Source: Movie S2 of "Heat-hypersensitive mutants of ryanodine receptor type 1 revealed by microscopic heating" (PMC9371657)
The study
The authors use a focused 1,455-nm infrared laser to warm cells locally and briefly while imaging calcium. They compare HEK293 cells expressing wild-type ryanodine receptor type 1 (RyR1, a calcium-release channel of the endoplasmic reticulum) with cells expressing RyR1 mutants linked to malignant hyperthermia.

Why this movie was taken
It shows the cells expressing the R164C mutant (doxycycline-induced); matching movies show wild type and other mutants. Cells are loaded with fluo-4, a cytosolic calcium dye that brightens when calcium rises. Single widefield fluorescence view in pseudo-colour (apparently black/blue low to yellow/red high; no colour scale is visible in the two frames seen). Base temperature 24 °C; heating lasts 2 s, about 10 °C in the analysed cells, falling with distance from the laser focus. The printed clock runs from -5.0 to 10.0 s, about 0.2 s per frame; 0 s is presumably heating onset. Scattered laser light can slightly raise the background during heating, and warming itself can alter dye brightness. Scale bar 20 µm.

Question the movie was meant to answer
Does fluo-4 signal change in these cells around a brief heat pulse, and if so when, in which cells and in what direction?

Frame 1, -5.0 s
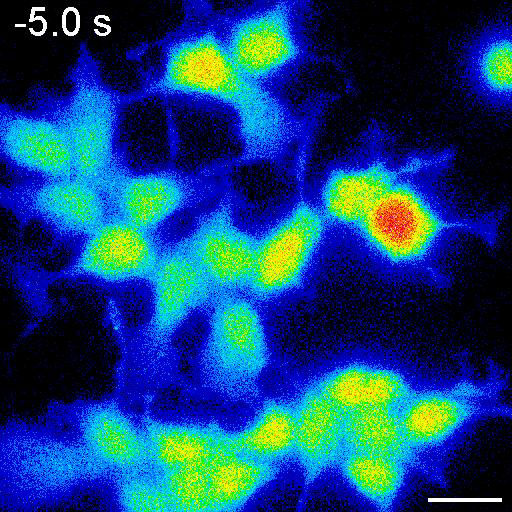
These HEK293 cells are resting at 24 °C, five seconds before the heat pulse, holding cytosolic calcium low by balancing release against removal. SERCA pumps load calcium into the endoplasmic reticulum, plasma-membrane pumps expel it, and release channels and leaks let some of it back. Doxycycline has made the cells express RyR1, normally skeletal muscle's release channel, which calcium itself can open, so release can feed on itself. R164C lies in the channel's large cytosolic N-terminal region; in other work, malignant hyperthermia mutations there make RyR1 open too readily, which can also partly drain the store. The experiment asks whether abrupt warming tips this balance, since heat could alter channel gating, pumping and leak together.

Fluo-4 fills whole cell bodies and faintly marks their thin processes, with no sharp local hotspot that would suggest a release site, although widefield blur could hide one. Cells differ severalfold in signal, and one rounded cell, pressed against a neighbour, far outshines the rest. It may have higher resting calcium, but a thicker body or more dye would look the same, because fluo-4 intensity alone does not give concentration. Each cell's own baseline is therefore the reference, and one frame cannot show whether any is already oscillating.

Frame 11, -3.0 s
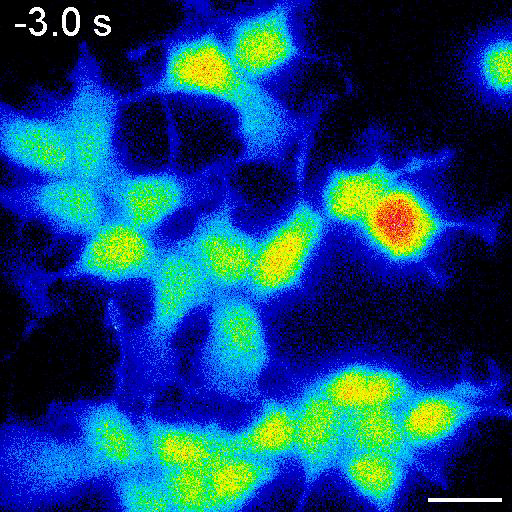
The cells keep cytosolic calcium steady over these two seconds before heating: no cell shows a change in fluo-4 signal beyond frame-to-frame noise, and no wave crosses a cell or passes between neighbours. Release and leak from the endoplasmic reticulum, plus entry from outside, are therefore roughly matched by SERCA uptake and export. If R164C makes RyR1 leaky here, that leak is being compensated at 24 °C and has not become the self-amplifying release that calcium-activated channels can support.

The brightest rounded cell also holds its level, so it is not in a brief spike that rises or decays within two seconds. A sustained high calcium level, a thicker body or more dye all remain possible. Two seconds alone cannot exclude slow spontaneous oscillations, but they would be unexpected: in other work near 25 °C, HEK293 cells expressing wild-type or mutant RyR1, R164C included, showed none over eight minutes without caffeine (PMC4482644). Each cell now has a flat reference so far.

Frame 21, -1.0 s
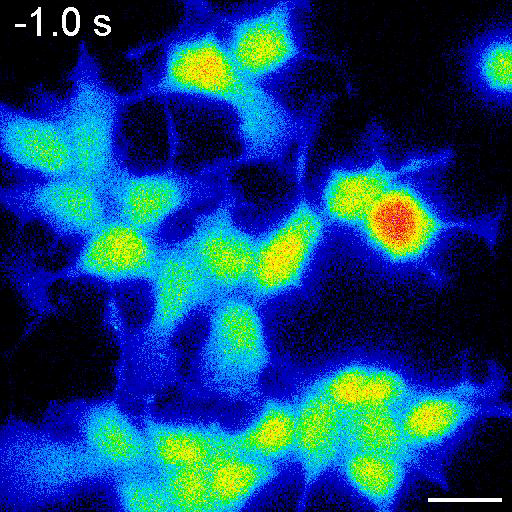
The cells are still at rest one second before the heat pulse: fluo-4 signal in each cell, including the brightest rounded one, varies no more than the flicker between neighbouring frames, and no cell starts a calcium rise or wave. Calcium release and removal have now stayed matched across all four seconds sampled, so any extra opening of R164C RyR1 at 24 °C is not triggering regenerative release in this window.

The brightest cell's level has now outlasted a brief calcium spike, leaving a lasting difference in calcium, dye load or thickness as the likelier reasons. The steady signal also argues against appreciable dye bleaching or drifting focus, either of which could imitate a slow calcium change. A response that begins in many cells together at heating would therefore be hard to put down to chance spontaneous activity, though a single cell firing alone could still be a slow oscillator.

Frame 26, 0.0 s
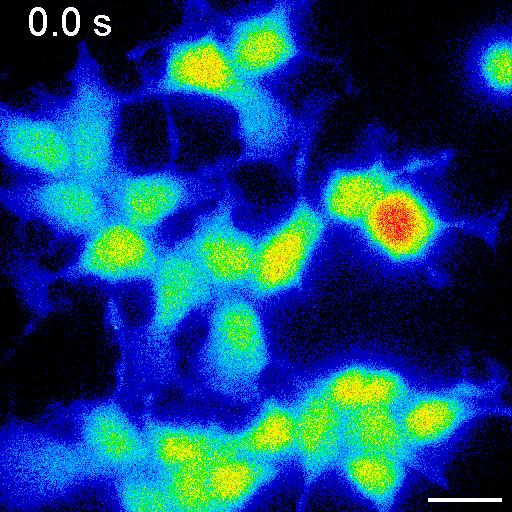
The cells reach the presumed start of heating still at rest: over this last second fluo-4 signal in each cell, including the brightest rounded one and its neighbour, stays within frame-to-frame flicker, and no wave or local rise appears. Across the sampled five-second baseline, release through R164C RyR1 and other leaks has stayed balanced by calcium uptake and export.

At the 0 s mark itself neither a calcium rise nor a dimming is visible, and the cell-free gaps have not brightened as scattered laser light might make them. Either this exposure precedes effective heating, or too little warming has accumulated to affect the channels, pumps or dye visibly. The frame therefore serves as the last reference and cannot yet tell us whether the mutant channel responds to heat. In the next frames, dye warming would probably change signal smoothly with local temperature, whereas regenerative release should give steeper rises, perhaps after different delays in different cells.

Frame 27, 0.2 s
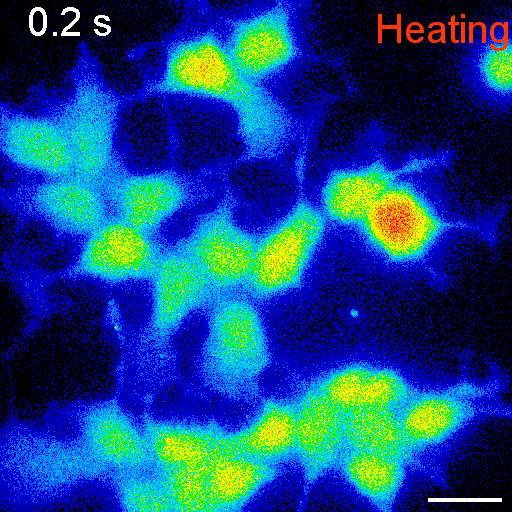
The cells are now being warmed, but calcium release has not outrun removal: by 0.2 s no cell shows a fluo-4 rise or a wave. The heating label is first seen here, so the 0 s frame belongs to the baseline. In other work, local infrared heating warms water within a fraction of a second, so R164C RyR1 has probably begun to feel the heat. Any extra opening has yet to raise bulk calcium; regenerative release would still need time to build.

The brightest cell dims slightly at its centre and several neighbours look marginally weaker, close to the flicker. Warm fluo-4 emits less light, which explains this more readily than a real calcium fall, though faster SERCA uptake could add to it. Such dimming could also mask a small early release. Cell-free gaps brighten faintly and one holds a new bright point, probably laser light rather than calcium.

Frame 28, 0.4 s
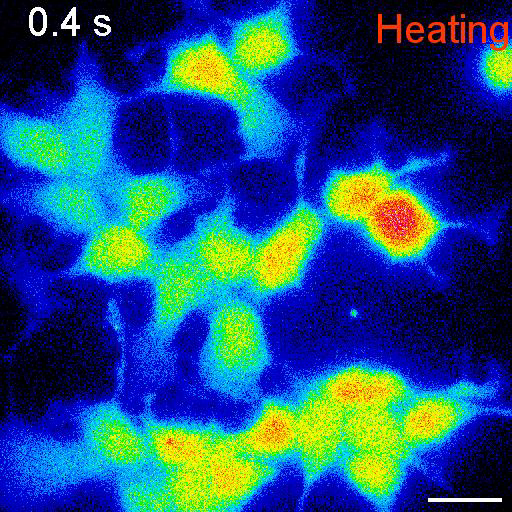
Cytosolic calcium is now rising in many cells while they are still being warmed, so release into the cytosol has begun to outrun removal. Between 0.2 and 0.4 s fluo-4 gains roughly 10 to 20% of resting signal in the brightest cell and its neighbour, the central cells and most of the lower cluster, while the upper pair and far-left cells mostly gain little. Warming the dye should dim it, and the cell-free gaps barely brighten, so neither the dye's temperature response nor scattered light explains the gain.

Such a nearly simultaneous start argues against chance oscillations. The bright point stays fixed, perhaps marking the laser focus, and cells near it mostly respond sooner. However, the upper-right edge cell and the leftmost lower-cluster cell, over 70 µm away, also gain about 15 to 20%. Heat probably opens R164C RyR1, with released calcium recruiting more channels, but other leaks or calcium entry remain possible. The cytoplasm around the bright cell centres brightens first, so the lower-cluster cells look more even than at rest. Calcium is probably released from the endoplasmic reticulum around the nucleus and then diffuses in. In other work on HeLa cells, calcium bursts followed recooling; here the rise begins during heating.

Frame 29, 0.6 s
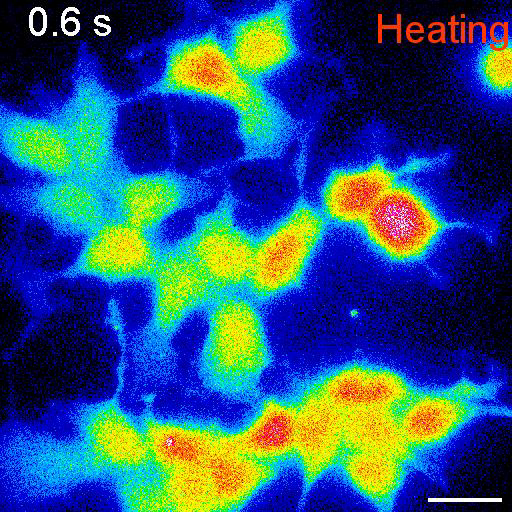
Cytosolic calcium keeps climbing during heating, so release still outpaces SERCA uptake and export. Between 0.4 and 0.6 s, fluo-4 brightens again in the brightest cell and its neighbour, across the lower cluster, and in the central and upper cells. The far-left cells have now joined: they gain about 8 to 17% of their resting signal in this step, as much as the upper pair. If local temperature is already levelling off, as infrared heating of water usually does within a fraction of a second, the continuing rise probably reflects sustained flux through R164C RyR1, with released calcium recruiting more channels.

Distance from the bright point does not fully order the responses: an oval cell fairly near it gains less than some lower-cluster cells farther away. RyR1 expression, store filling or dye load may therefore also matter. No wave travels across a cell or between neighbours, although cell centres still lag slightly behind the cytoplasm around them. One small spot in the lower cluster brightens with its cell, but was already brighter at 0.4 s, so it need not be a release site. The brightest cell's centre nears the display's upper limit, which may hide further increases.

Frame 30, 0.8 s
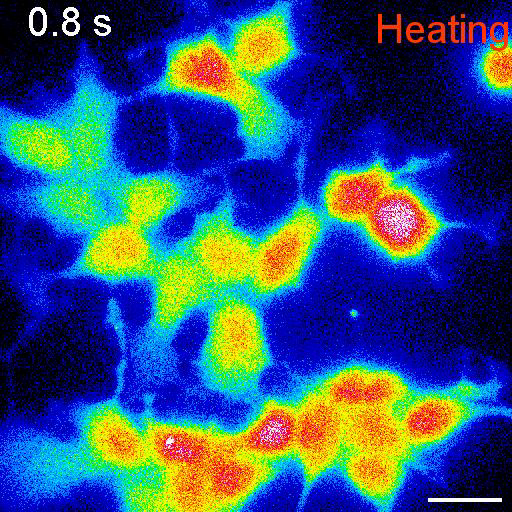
The cells are still gaining cytosolic calcium 0.8 s into the pulse, so release continues to exceed SERCA uptake and export, with no sign yet of store exhaustion or channel closure. Fluo-4 rises clearly across the lower cluster, in the brightest cell's neighbour and in the upper and far-left cells. The central cells near the bright point mostly gain less in this step, so the rise is now steeper in several cooler cells than in some that began strongly. The gaps between cells barely change, so scattered light is not driving the gain.

A rounded cell at the upper-right edge, about 80 µm from the bright point, brightens more than the oval cell much nearer it. If that point marks the laser focus, local temperature alone does not set response size; RyR1 expression, store filling or dye load probably contribute. No wave passes between neighbours, which fits parallel release in separate cells, probably through heat-opened R164C RyR1 reinforced by calcium. A good part of the brightest cell's centre is now at the display limit, hiding some of its further rise.

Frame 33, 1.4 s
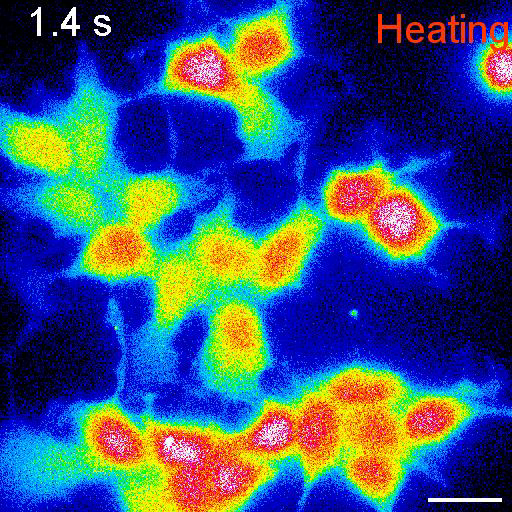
The cells are no longer moving together: some still accumulate cytosolic calcium, while in others release and removal are coming into balance before heating ends. Between 0.8 and 1.4 s, fluo-4 climbs steadily in the rounded cell at the upper-right edge, the upper pair and the left part of the lower cluster. The far-left cells climb just as far as the upper pair relative to rest, to about 1.4 to 1.6 times their resting signal, so they are slower responders rather than weak ones. The oval cell near the bright point and the nearest lower-cluster cells barely change after peaking near 1.0 to 1.2 s, and the brightest cell gains little, though display saturation limits that reading.

If the bright point marks the focus, cells nearer it rise and level off sooner: half the rise is reached at about 0.65 s within 45 µm and 0.9 s beyond 70 µm. Falling store calcium, faster SERCA pumping or RyR1 closing could each end the rise sooner in hotter cells, and warm dye may hide some of it. Cooler cells probably build calcium-assisted release more slowly. A thin extension below the upper pair peaks by about 1.2 s, ahead of the thicker bodies, perhaps because its small cytosol fills quickly. No wave links neighbours, so these differences probably arise within each cell.

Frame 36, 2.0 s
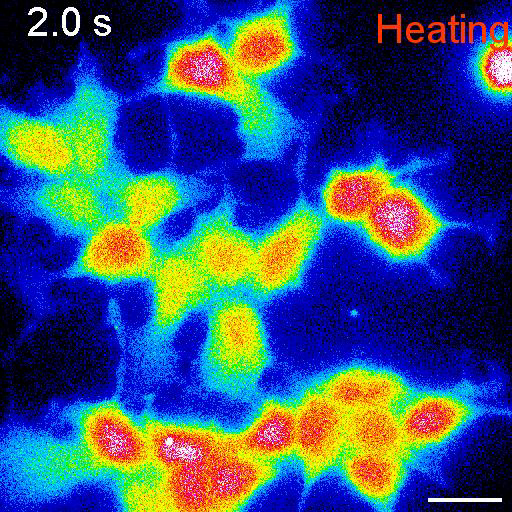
The calcium balance has now tipped toward removal in many of the cells that responded early, even though heating is still marked as on. Fluo-4 fades in the brightest cell, mainly from 1.4 to 1.6 s, and its saturated centre keeps shrinking. The oval and central cells, the right part of the lower cluster and, most strongly, the thin extension below the upper pair also dim. The rounded cell at the upper-right edge is still rising, while the leftmost lower-cluster cell and far-left cells hold or gain slightly, so the reversal is not shared by all cells.

If the bright point marks the focus, most of the declining cells lie in the hotter region, and peak times come later with distance from it. Emptying stores or RyR1 closing probably reduce release there while SERCA and export, likely sped by warmth, clear calcium; the frames cannot separate these. Further dye warming could contribute, but a near-steady temperature should not keep dimming it. The bright point weakens at 2.0 s, perhaps because the laser switched off partway through this exposure. Cooling alone would brighten the dye, so it cannot explain the decline.

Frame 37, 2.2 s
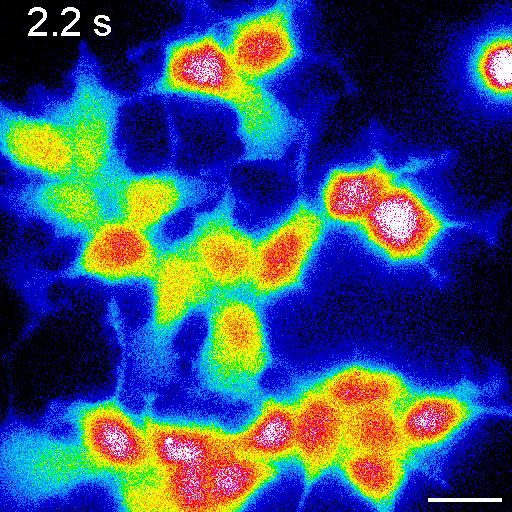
The cells have begun to cool, and the sudden gain in fluo-4 signal probably reflects the dye recovering its brightness more than a new calcium release. The heating label and the fixed bright point disappear together, which supports that point being the laser focus. In this one step the brightest pair, the oval cell and the right part of the lower cluster brighten most obviously, while the far-left cells gain little. The darkest cell-free areas do not brighten, so stray light is not responsible.

A simultaneous jump, strongest nearer the focus and reversing the slight dimming seen at 0.2 s, is what recooled dye should give. It also implies that warmth had been hiding part of the calcium rise in the hotter cells. SERCA slowing on cooling, or a recooling burst like that reported in HeLa cells, could add real calcium. A dye effect should soon level off, whereas release could keep climbing.

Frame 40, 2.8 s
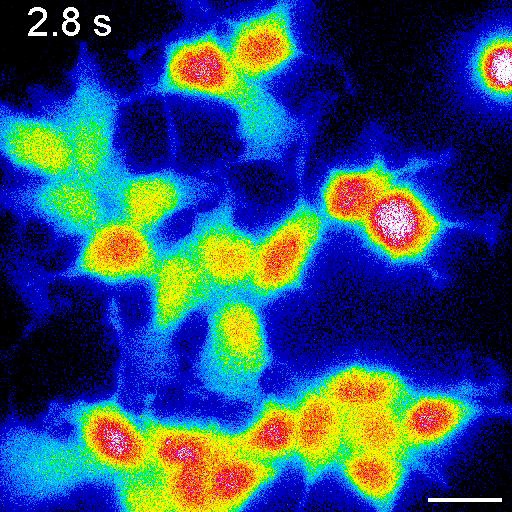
The cells are now clearing calcium faster than they release it, and this has become a shared response rather than one limited to the early responders. Over the 0.6 s after the cooling jump, fluo-4 fades progressively in the brightest pair, central cells, lower cluster and upper pair. The far-left cells, still holding or gaining late in the pulse, also dim. Cooling should brighten the dye, so this probably reflects a real calcium fall.

No second rise follows the jump, which supports dye recovery as its main cause and argues against a large recooling burst of the HeLa type. Calcium-assisted release has not sustained itself without heat: R164C RyR1 has probably become less active, letting SERCA and export dominate, though depleted stores could contribute. The leftmost lower-cluster cell declines less than its neighbours, and the cell at the upper-right edge remains near the display limit, suggesting slower clearance or lingering release, although saturation may hide some decline in the latter.

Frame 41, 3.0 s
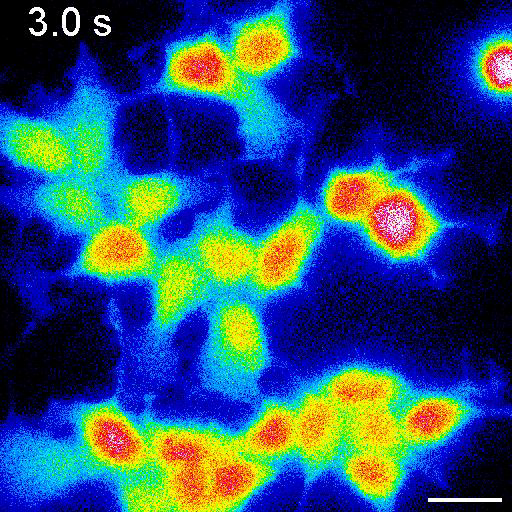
The cells go on lowering cytosolic calcium at 3.0 s, with removal still modestly ahead of release about a second after heating ended. Fluo-4 fades a little further in the brightest pair, whose saturated centre becomes sparser, and in the upper pair, the lower cluster and most far-left cells. Each step is small, but it continues the decline since 2.2 s across separate cell groups, so it is unlikely to be flicker alone.

The leftmost lower-cluster cell, which had been lagging, also loses more of its peak signal, so its release is probably subsiding too. The cell at the upper-right edge stays near the display limit, but its saturated centre has thinned as well, so it is probably clearing calcium behind that limit. The decline is gradual, as expected if SERCA and export, slower again near 24 °C, must clear calcium held on cytosolic buffers and on the dye itself. Residual R164C RyR1 leak could slow it further. No cell starts a new rise or wave.

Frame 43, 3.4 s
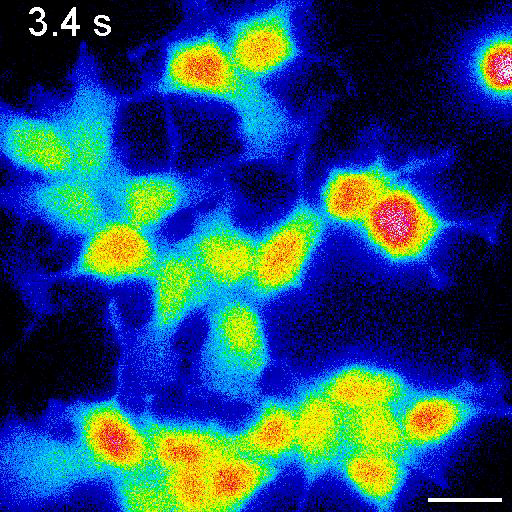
The cells keep clearing cytosolic calcium, and the decline in the cell at the upper-right edge is now plain. Between 3.0 and 3.4 s its saturated centre becomes much smaller and sparser, so its earlier plateau near the display limit probably hid part of a decline rather than showing wholly sustained release. Fluo-4 also falls stepwise in the brightest pair, the upper pair, the central cells and across the lower cluster. The dimmer far-left cells lose at least as large a share of their signal, so their calcium is being cleared no more slowly.

The extra heat should largely have dissipated by now, so dye temperature is unlikely to drive this continuing fall. Bleaching is also a poor explanation, given the flat baseline. SERCA is probably returning calcium to the endoplasmic reticulum while plasma-membrane pumps expel some, though the frames cannot separate these routes. Whole bodies dim without a wave or renewed rise, which suggests that calcium-activated R164C RyR1 is not reigniting release at 24 °C even while calcium is still raised.

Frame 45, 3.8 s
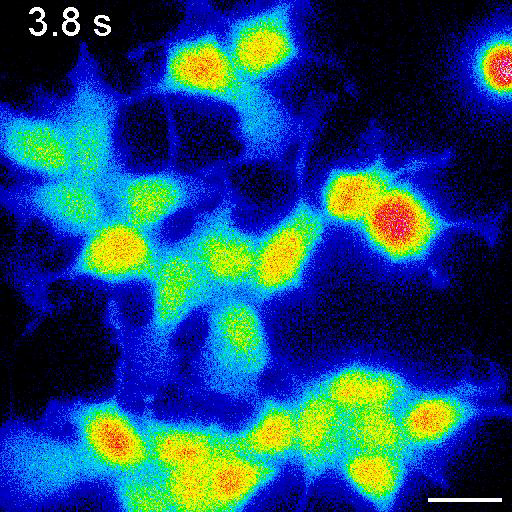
The cells are still removing calcium faster than they release it, nearly two seconds after heating ended, and have not yet settled at a new balance. Between 3.4 and 3.8 s, fluo-4 falls in successive steps in the brightest pair, upper pair, central cells, lower cluster and far-left cells alike. The leftmost lower-cluster cell, which lagged earlier, now declines steeply too, so any lingering release there no longer matches removal.

Both the brightest cell and the cell at the upper-right edge have mostly dropped below the display limit, so saturation hides less of their clearance, and the edge cell's fall is clear. Cells near and far from the presumed focus fade together, most losing half of their post-heating fall by about 3.4 to 3.8 s, as expected if SERCA and plasma-membrane export now act at a shared base temperature. The edge and leftmost lower-cluster cells run about half a second later. Larger visible drops in brighter cells need not mean faster pumping, since dye load and thickness scale the signal. No cell reignites release.

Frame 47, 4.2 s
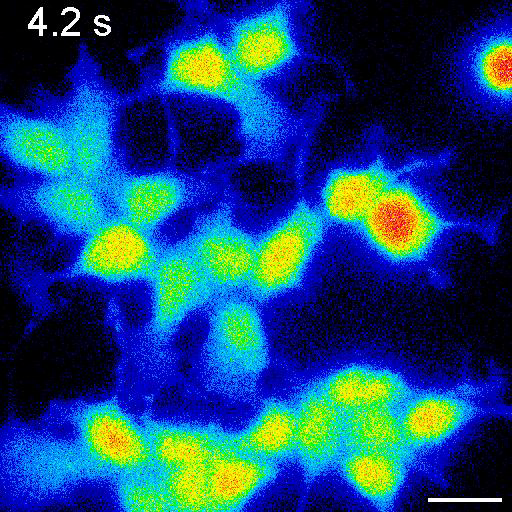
The cells continue to lower cytosolic calcium 2.2 s after heating ended, and the first of them are back at their resting signal. By 4.2 s the brightest cell, one of the upper pair and a lower-cluster cell close to the bright point have fallen to or just below their level before heating. The far-left cells, whose fall over these 0.4 s is similar relative to rest, are within a few percent of theirs.

The cell at the upper-right edge and the leftmost lower-cluster cell are falling fast, yet both remain about 50 to 60% above rest, having risen furthest. This fall through a wide range of signal levels, with no cell turning upward, suggests that R164C RyR1 no longer supplies enough calcium-assisted release to offset SERCA and export at 24 °C. RyR1 closing after cooling or partly emptied stores could each explain that; fluo-4 reports only the cytosol, so store content remains unknown. Because signal in the earliest cells has not levelled off on reaching rest, it is not yet clear that recovery will stop at the old baseline.

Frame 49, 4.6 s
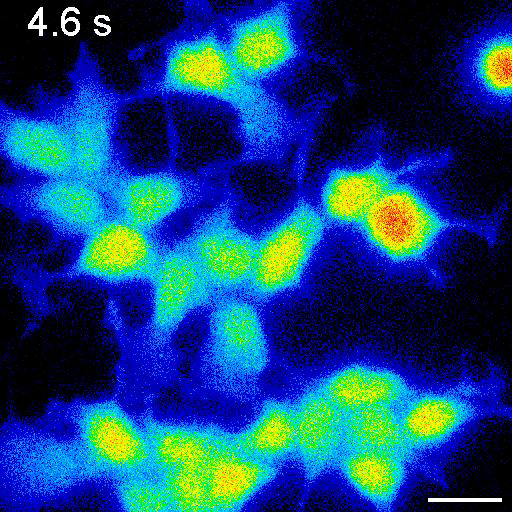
The cells as a group have cleared the heat-evoked calcium load 2.6 s after heating ended, yet removal still runs ahead of release and leak. By 4.6 s fluo-4 averaged over the cells is back at its level before heating. Cell by cell, however, it has already slipped below rest in the brightest cell, one of the upper pair, the far-left cells and much of the lower cluster near the bright point. The brightest cell's neighbour is slightly above rest, and the cell at the upper-right edge and the leftmost lower-cluster cell are still about 40 to 50% above.

In the brightest cell, the zone of highest signal contracts toward the centre, but this probably reflects a uniform calcium fall in a rounded body that is thickest there, rather than a wave of removal moving inward. A fall that passes through the resting level without slowing suggests that uptake and export are still raised, or that resting leak is now smaller. Partly emptied stores would do both, since they hold SERCA back less and have less calcium to leak through R164C RyR1. No cell renews release.

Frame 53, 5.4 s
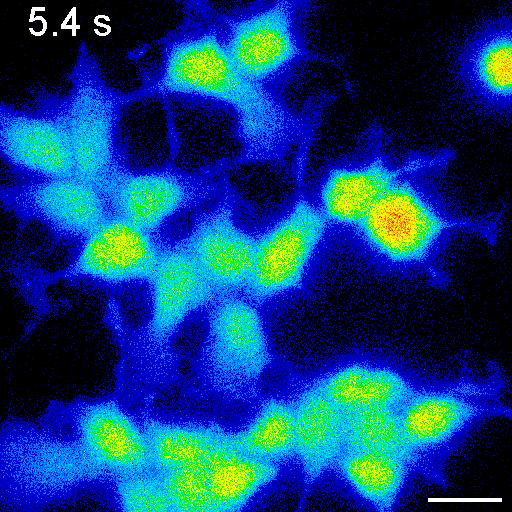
The cells keep drawing down cytosolic calcium 3.4 s after heating ended, and most are now below the level they held before it. From 4.6 to 5.4 s, fluo-4 falls in the brightest cell, the oval and central cells, the upper pair, the lower cluster and, by a smaller step, the far-left cells; averaged over the cells it is roughly a tenth under rest. The brightest cell's neighbour has just returned to its resting signal. The cell at the upper-right edge and the leftmost lower-cluster cell fall fastest but remain about a quarter above rest.

The rise took under two seconds, but clearance is lasting longer, as expected when open channels let calcium run down a steep gradient while SERCA and plasma-membrane pumps must spend ATP to move it back. The undershoot makes a large residual R164C RyR1 leak unlikely in most cells. It fits partly emptied stores taking calcium back and leaking less. Such stores might also start store-operated entry, but in other work that takes seconds to tens of seconds (PMC10758431), and no upturn is visible. Cytosolic fluo-4 cannot separate these contributions.

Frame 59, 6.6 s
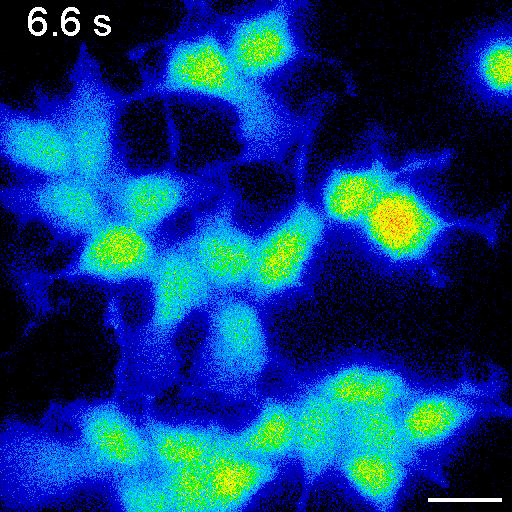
The cells are still lowering cytosolic calcium 4.6 s after heating ended, further below rest in most of them, but removal now only slightly exceeds release and leak. Over these 1.2 s, fluo-4 falls by small steps in the brightest cell, its neighbour, the oval cell, the upper pair, the far-left cells and much of the lower cluster.

The two latest cells lose the most signal. The cell at the upper-right edge drops from well above rest to within a tenth of it, and the leftmost lower-cluster cell falls at least as far and reaches its resting signal. Having risen furthest and stayed high longer, they are probably at an earlier stage of the same recovery. Slower decline elsewhere is expected as calcium falls and SERCA and plasma-membrane pumps have less to bind, while refilling stores would gradually restore resting leak through R164C RyR1. No cell restarts release.

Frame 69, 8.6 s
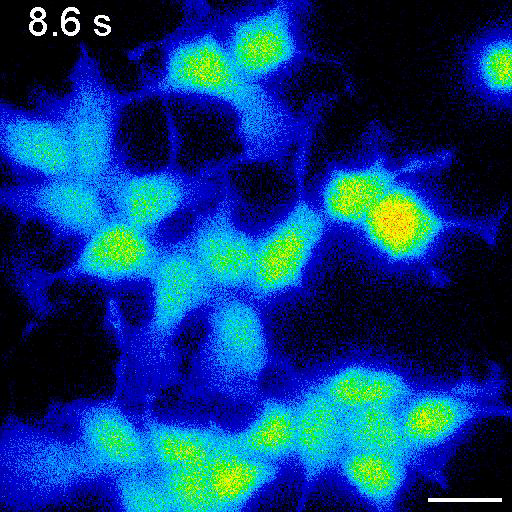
The cells are close to a new calcium balance 6.6 s after heating ended, and in most it lies below the one they started from. Over two seconds, longer than the whole rise took, fluo-4 falls only slightly in most cells. Averaged over the cells, it sits at a little over four-fifths of its level before heating. The cell at the upper-right edge has just come back to its own resting signal, and the leftmost lower-cluster cell has slipped about a tenth below it.

The late-responding cell at the upper-right edge has now slowed as well, which supports the idea that its larger fall earlier reflected an earlier stage of recovery rather than unusually strong pumping. As calcium falls, SERCA and plasma-membrane pumps bind less of it, so flux in and out converge. Convergence below the old level means that leak and entry are smaller, or uptake and export stronger, than before the pulse. Partly emptied stores are the likeliest single reason, although the cytosolic dye cannot show them. No cell fires again, so the heat pulse has not started repeated oscillations in this window.

